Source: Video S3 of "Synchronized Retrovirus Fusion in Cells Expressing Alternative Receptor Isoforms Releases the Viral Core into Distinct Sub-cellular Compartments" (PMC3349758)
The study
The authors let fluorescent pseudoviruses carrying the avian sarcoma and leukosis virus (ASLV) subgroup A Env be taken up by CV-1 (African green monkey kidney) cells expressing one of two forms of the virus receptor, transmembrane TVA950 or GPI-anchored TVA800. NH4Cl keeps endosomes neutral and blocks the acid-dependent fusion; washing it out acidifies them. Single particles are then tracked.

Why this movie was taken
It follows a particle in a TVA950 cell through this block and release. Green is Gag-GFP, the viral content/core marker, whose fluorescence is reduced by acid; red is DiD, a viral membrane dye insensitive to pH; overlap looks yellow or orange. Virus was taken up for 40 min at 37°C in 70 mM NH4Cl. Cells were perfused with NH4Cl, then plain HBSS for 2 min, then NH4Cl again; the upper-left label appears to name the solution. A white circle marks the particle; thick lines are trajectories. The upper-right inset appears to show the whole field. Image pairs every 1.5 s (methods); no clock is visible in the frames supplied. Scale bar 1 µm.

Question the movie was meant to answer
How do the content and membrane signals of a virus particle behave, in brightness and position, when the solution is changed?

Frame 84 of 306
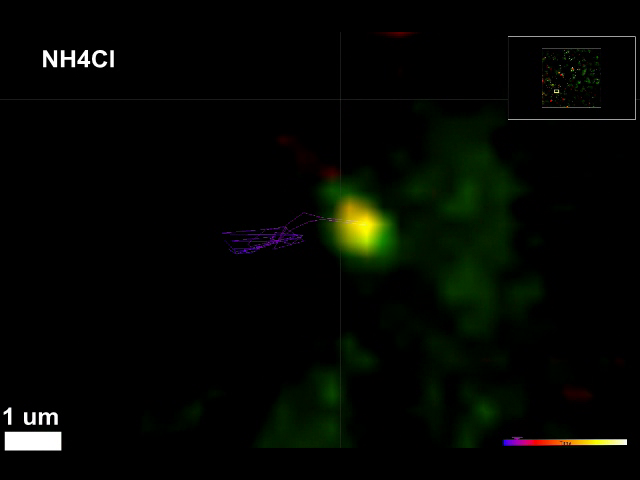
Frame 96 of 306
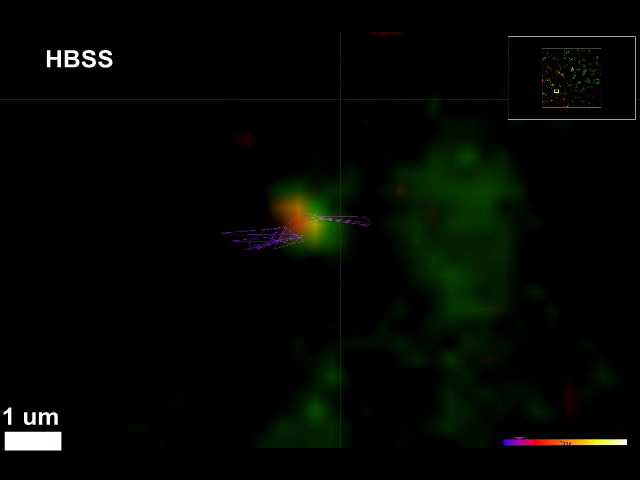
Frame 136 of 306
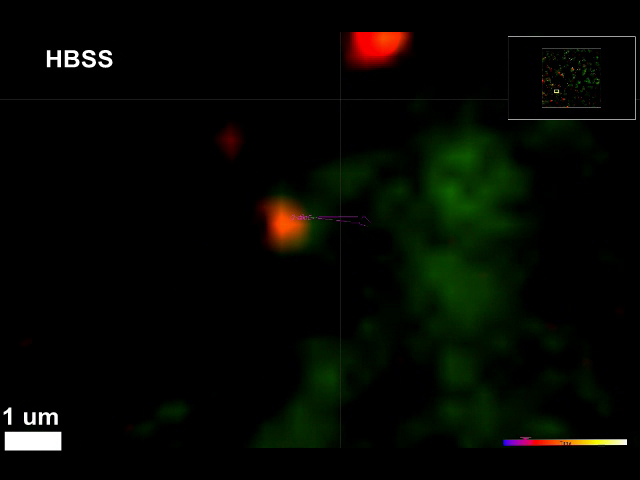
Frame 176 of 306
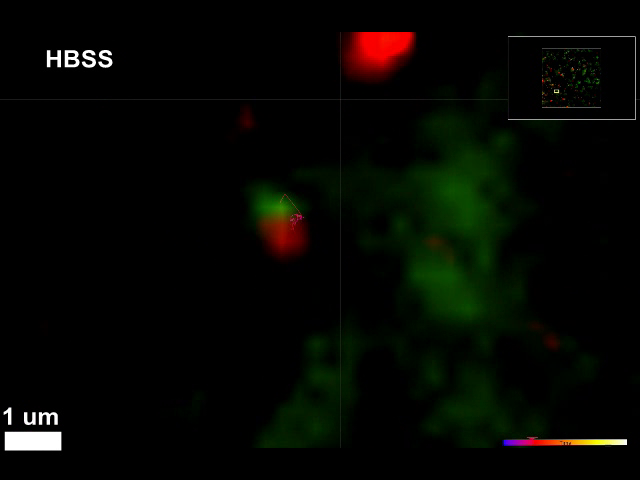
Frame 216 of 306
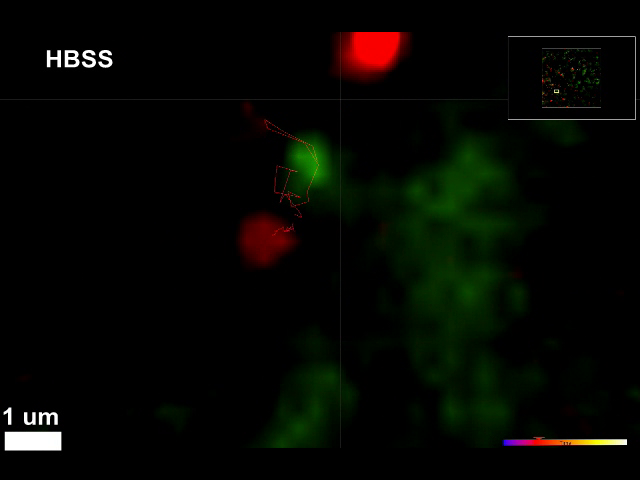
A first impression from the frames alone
Several DiD-positive carriers seem to fall quiet together in HBSS and become mobile again around its end. Seen: the tracked endosome shuttles before the wash, then mostly jitters from about frame 105 to 236. The larger structure flickers in and out at the field edge at varied positions up to frame 105, stays in nearly one place from about 114 to 244, then moves into the field by 269. The small spot shifts between frames 79 and 96, then hardly moves until about 237. Inference: a shared pause suggests a cell-wide cause, such as the cytosolic acid load after NH4Cl washout affecting motors or actin, and not a change private to the fusing endosome. The tracked endosome resumes before the NH4Cl label, which could match cytosolic pH recovery. The notes treated the pause as a one-particle event. Three objects are still few, and the larger one is cut by the field edge.

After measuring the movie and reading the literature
Virus-carrying vesicles halt together during ammonium washout
In one cell, three of three dye-labelled spots nearly stopped travelling within seconds of ammonium chloride being washed out and moved again around its return, but the cause was not tested and other movies show at most a weak version.

The tests that could establish a cause could not be run: full-field tracking, mock exchange, matched osmolarity, clamped pH. The repeat test I could run was weak, with a full pause in none of three other movies.

What is seen is clear in one cell. Three of three dye-labelled objects travel in ammonium chloride, nearly stop when it is washed out, and travel again around its return. After removing repeated frames, the tracked endosome's median step was 0.29 um before, 0.053 um in frames 99-225 and 0.25 um after. Its 51 quiet steps are all under 0.2 um; elsewhere no such run exceeds three. The larger, edge-cut structure and the faint spot follow the same course less securely. The released core, in the same frames, keeps stepping 0.41 um. So the images are not frozen, the cytoplasm has not set, and the quiet is not a tracking fault.

The reader's argument from early restart fails. Green inside the larger structure reports acidity; it is dark until frame 227 and returns at 229-232, as haze falls, whereas the label changes at 252. The endosome restarts with the solution. The quiet also begins about 30 images before core separation, so release does not cause it.

The proposed mechanism is untested. Mean cytosolic pH, measured by the authors in other cells, dips and then climbs to about 7.15 before ammonium returns, yet steps stay flat throughout. A pH threshold, luminal acidity, volume, flow or focus, or chance in a single cell, all remain.

Elsewhere, S4 slows about 40% and recovers; one S1 particle shows a tiny reversible drop; S2 slows without recovery; two bystanders do not change. Those carriers barely moved beforehand, so they test arrest poorly. Published kymographs are mostly straight: one of six in Fig 1 calms during HBSS and moves later, but its jitter persists well into HBSS; S8C calms without recovering; the S7 endosome is flat in both solutions.

The paper does not describe the pause. It calls endosomes restricted and compares them with cores after separation, with example MSDs beginning inside HBSS. The nearest paper I opened, on acid-arrested yeast cytoplasm, shares proton load and lost organelle motion but also stops foreign particles. What is left as new is a reversible near-stop of carriers in one mammalian cell during ammonium washout, beside a mobile core. It is a modest lead, and a caution for mobility comparisons made within the wash.

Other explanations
1. Luminal acidification or vesicle deflation changes motor recruitment: about 15%. For: low luminal pH lasts as long as the pause (Fig S2A). Against: onset within seconds, while luminal pH is still falling.
2. Osmotic, volume, outside-pH (7.8 to 7.2) or other NH4Cl-removal effects: about 15%. For: haze brightens in HBSS in all four movies; Methods do not say whether salt was replaced when NH4Cl was added.
3. Focus or perfusion-jet effect: about 15%. For: the large structure brightens sharply at frames 107-119; haze is steadier in HBSS; y motion weakly correlated before the wash. Against: x motion independent; focus hardware-corrected; the core moves in HBSS. Haze registration was too noisy to settle it.
4. Chance overlap of pauses: about 25%. For: one cell, one washout, two imperfect objects, weak repeats, staggered restart. Against: 51-step quiet run, rank 2 of 121 shifts, near-simultaneous onset.
5. Change private to the fusing endosome: under 5%. Quiet begins about 30 images before core separation and includes two other objects.
6. Solidification of the whole cytoplasm: under 3%; the core is mobile.

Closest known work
PMC4850707 (opened in passages): acidification of the cytoplasm arrests organelles and tracer particles, chiefly in yeast. Same: proton load with loss of organelle mobility. Differs: dormancy or energy depletion, solid-like cytoplasm that also stops foreign particles; here a released core stays mobile.
PMC3349758 (source, opened): same movie and mean cytosolic pH course; pause not reported.
Abstracts only: PMC3167862, dynein drives long early-endosome runs, no pH challenge; PMC5505971, NH4Cl side effects in neurons, no endosome transport.
From memory, unchecked: Heuser 1989 and Parton 1991, cytoplasmic acidification redistributes lysosomes/late endosomes.
Left as new: a reversible near-stop of carriers during NH4Cl washout in one mammalian cell with a mobile core alongside. Eight open-access searches found no report of it.

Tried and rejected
Frozen or duplicated images: rejected. Common drift: unlikely from x motion, not fully excluded in y; haze registration too noisy. First S1/S2 trackers had wrong starting points, replaced in a check. Restart before NH4Cl as a sign of cytosolic recovery: rejected, label lags. Passing core as sole source of the green rise at 229-232: insufficient, rise persists to 306, though values fluctuate and some nearby early frames (119-142) are also raised. Against the reading: weak or absent repeats, two unchanged bystanders, no recovery in S2, mostly straight kymographs in Figs 1 and S8, flat MSD in Fig S7, staggered restart.

